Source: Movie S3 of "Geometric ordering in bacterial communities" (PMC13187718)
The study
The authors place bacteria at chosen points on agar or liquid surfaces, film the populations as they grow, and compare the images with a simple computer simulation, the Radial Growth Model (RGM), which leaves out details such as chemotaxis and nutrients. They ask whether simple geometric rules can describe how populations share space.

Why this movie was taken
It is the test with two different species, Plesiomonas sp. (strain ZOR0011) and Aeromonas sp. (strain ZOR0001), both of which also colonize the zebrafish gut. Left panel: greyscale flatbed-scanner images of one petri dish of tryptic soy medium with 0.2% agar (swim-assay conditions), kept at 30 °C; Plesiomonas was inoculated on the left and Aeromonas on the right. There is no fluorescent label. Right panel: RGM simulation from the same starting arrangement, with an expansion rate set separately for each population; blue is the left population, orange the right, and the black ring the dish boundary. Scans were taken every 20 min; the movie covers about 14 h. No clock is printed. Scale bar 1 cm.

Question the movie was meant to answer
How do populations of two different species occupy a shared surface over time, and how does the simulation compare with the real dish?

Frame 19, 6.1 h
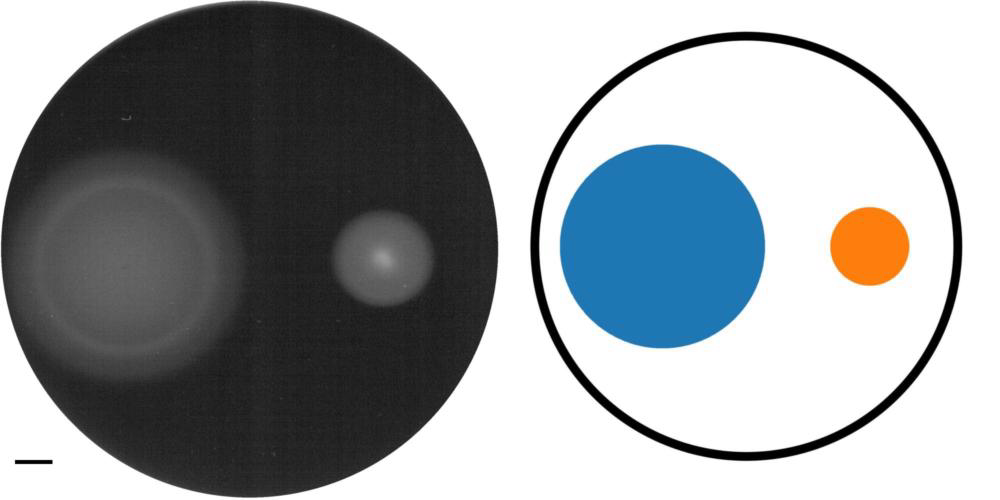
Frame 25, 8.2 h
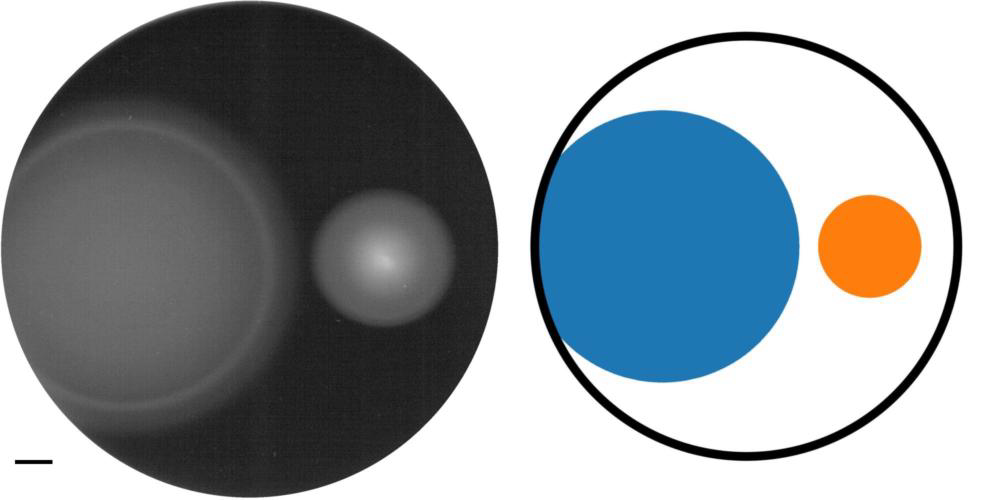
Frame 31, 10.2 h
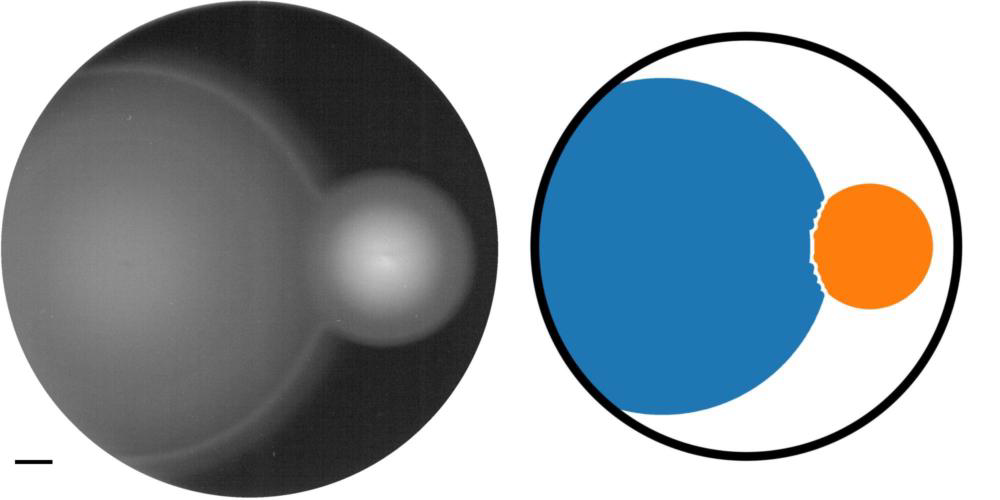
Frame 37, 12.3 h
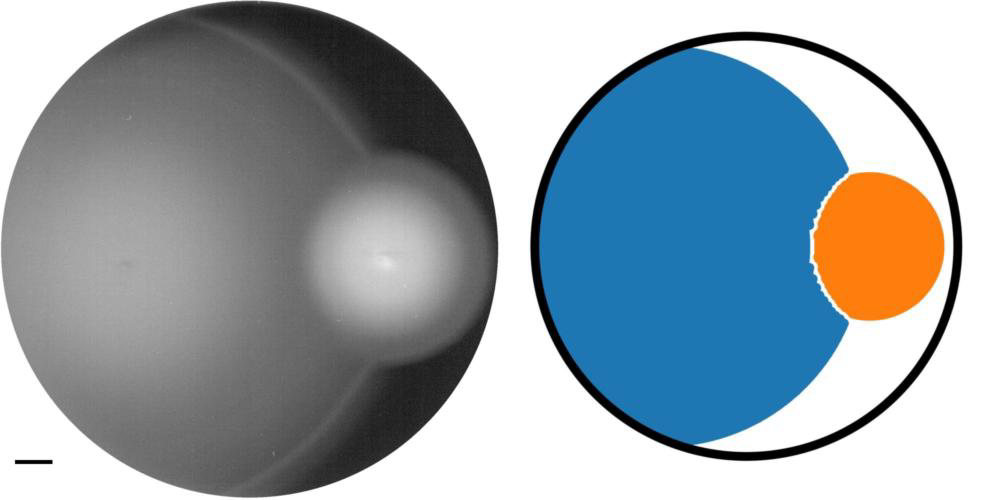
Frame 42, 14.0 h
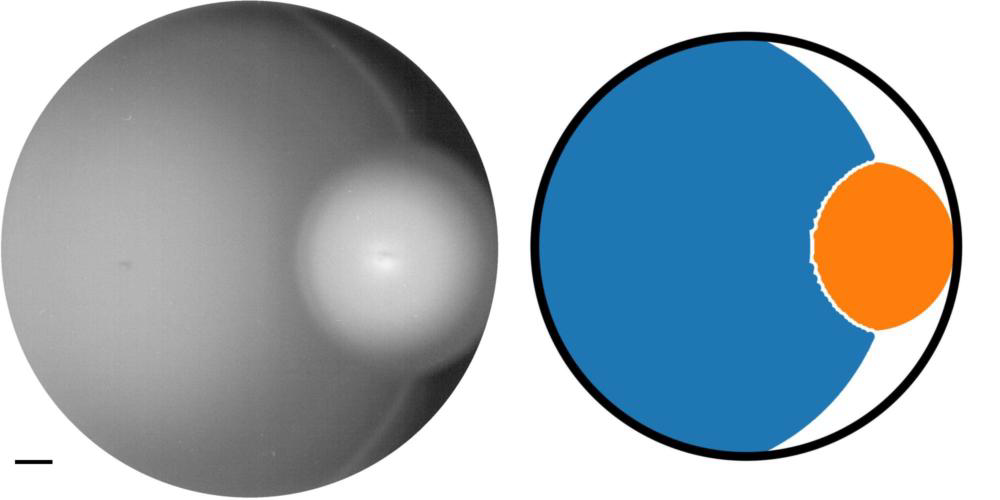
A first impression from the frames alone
The Plesiomonas ring is lost only where it enters Aeromonas territory. Seen: the ring is present up to the Aeromonas edge (about 9.2 h) and no longer distinguishable there by 9.6 h, while the flanks beside the junctions stay sharp and keep their speed. Established: travelling bands need an unconsumed attractant ahead of them. Inference: Aeromonas has probably already used the ring's attractant or oxygen, so the ring would act as a local probe of what the neighbour consumed. Contact killing, or simple masking by the brighter Aeromonas signal, could look the same.

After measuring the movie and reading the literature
Fast swimmer's bright ring stops at neighbour's edge
On one dish, when the fast-spreading Plesiomonas swarm reaches the slower Aeromonas colony, its bright ring and most of the faint haze ahead of it can no longer be seen past the colony's edge, while the ring on either side carries on and runs slightly ahead right beside the neighbour.

What cannot be settled comes first: this is one unlabelled dish with one collision, so the cause of the ring's loss is untested.

Plesiomonas spreads as a bright ring with a faint haze of cells ahead of it. The first reader saw the ring vanish only where it meets Aeromonas. The pixels agree. On the line between the colonies ring contrast drops from 2.92 to 0.88 in one 20 min frame (27 to 28) and stays at or below 1.20 in all 14 later frames, against 3 or more on the flanks. Beside the two junctions it is below half strength in 19 of 19 testable junction-frames more than 16 px inside Aeromonas; an intact ring added to Aeromonas would be below half in none. Masking by Aeromonas's brightness is excluded for a full-strength ring from frame 29 (11 of 11 injections), mostly for a half-strength one (8 of 11), and not for a faint remnant.

The loss is not special to the ring. Inside Aeromonas the profile stays near its free-side form and far below the sum of both populations. Most of the haze is missing before the ring arrives, though 25-30% of the expected excess remains, from edge blur or limited entry. The simplest reading is that the whole front halts at occupied ground.

That halt is the source paper's own result, stated for V. cholerae and, as a curved boundary, for this dish. Its Figure 3C shows the ring ending at the Aeromonas outline, uncommented. In Movie S1 all three V. cholerae pairs halt at a stable seam. Soft-agar work on single species has debated depletion, agar stress and inhibitors for such halts.

Depletion by Aeromonas is plausible: its estimated depletion layer of about a millimetre suits the sharp loss (inference), and same-strain halts show killing is not required. Physical resistance fits as well. Killing and limited mixing remain possible.

One detail refines the first reading. The far flank keeps its speed, but just outside Aeromonas the ring runs 2.5-5.5 px (about 1 mm) ahead in 20 of 20 junction-frames; synthetic overlaps reach 2 px in 1 and 2 of 20, and before contact the same angles mostly show 1 px or less. These are two junctions followed over time, and the controls are noisy after frame 35. Plain starvation would predict lag. Classical theory allows bands to speed up where attractant is scarcer, but two fronts closing a wedge might do the same. Aeromonas-conditioned, cell-free agar would test it. I score this as a new case of a known kind.

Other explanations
Optical masking: excluded for a full-strength ring from frame 29 (11 of 11), mostly for half strength (8 of 11), not for quarter strength or at frame 28. 5%.
Uncalibrated scatter compression making two populations look like one: display reads to about 229 and many missing sums fall below that, but grey is not calibrated to cells. 5%.
Mixing or replacement at constant turbidity: cannot be excluded without a label; the almost unchanged Aeromonas profile argues against it, the 25-30% residual haze at frames 27-29 allows some entry (edge blur would too). 10%.
Physical resistance of a dense neighbour or stressed agar (PMC5025637 and the source's wording): fits a sharp edge equally well; not separable. 22%.
Secreted inhibitor or repellent: disfavoured because the ring leads rather than lags beside Aeromonas; not excluded. 8%.
Contact killing: compatible with loss at the edge. The haze stopping first does not exclude it, because haze cells could be killed too. 8%.
For the forward lead only: two fronts closing a wedge, or haze cells piling up at the Aeromonas edge, are as likely as a depletion margin.

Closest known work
Nearest: PMC13187718 (source, opened): same dish; already reports that fronts stop on contact and the boundary between these two species. Left as new: the ring and haze measurement, the test against simple addition, and the small forward lead.
PMC5025637 (opened, passages): two P. putida swimming populations halt before contact in soft agar, also P. aeruginosa and E. coli; mechanical stress proposed, no link to nutrients found. Differs: one species per plate, a gap, no ring.
PMC12114501 (opened, passages): H. pylori soft-agar gaps, independent of chemotaxis and nutrient level, dependent on quorum sensing; reviews nutrient depletion, agar stress and inhibitors as explanations, and says colonies can also merge or cross. Differs: one species, a gap.
PMC4829188 (opened, passages): two E. coli populations in one travelling pulse synchronise speed. Differs: travelling together, not colliding.
PMC8857193 and PMC9727664 (search openings only, not opened): swarm boundaries by kinship in B. subtilis; competition of two P. putida strains.
No paper found on a ring of one species ending at another species' edge, but I made only ten title/abstract searches.

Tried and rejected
The first synthetic 'larger-of-two' dish had a sharp crease that fooled the detector; rebuilt with blur. The automatic Aeromonas edge used in checks failed at frames 31, 38 and 39 (139 px instead of about 89-116), which mixed distance bins; with it, 15 of 20 junction-frames led by 2 px. Replacing it with a line fitted to the seven good frames gave 20 of 20, and the 14 junction-frames with a good edge already gave 14 of 14. With the corrected edge the synthetic dishes are noisy at frames 36-39 (-3.0 to +2.5 px), so the lead is least secure there. The lower junction also showed a 1-2 px far-field drift, removed by a local baseline. Synthetic sums at frames 20-23 were unreliable and not used. The few-grey axis excess at frames 27-29 is not read as invasion. The late inward drift of the axis minimum is not read as boundary motion, since a brightening Aeromonas core gives it.

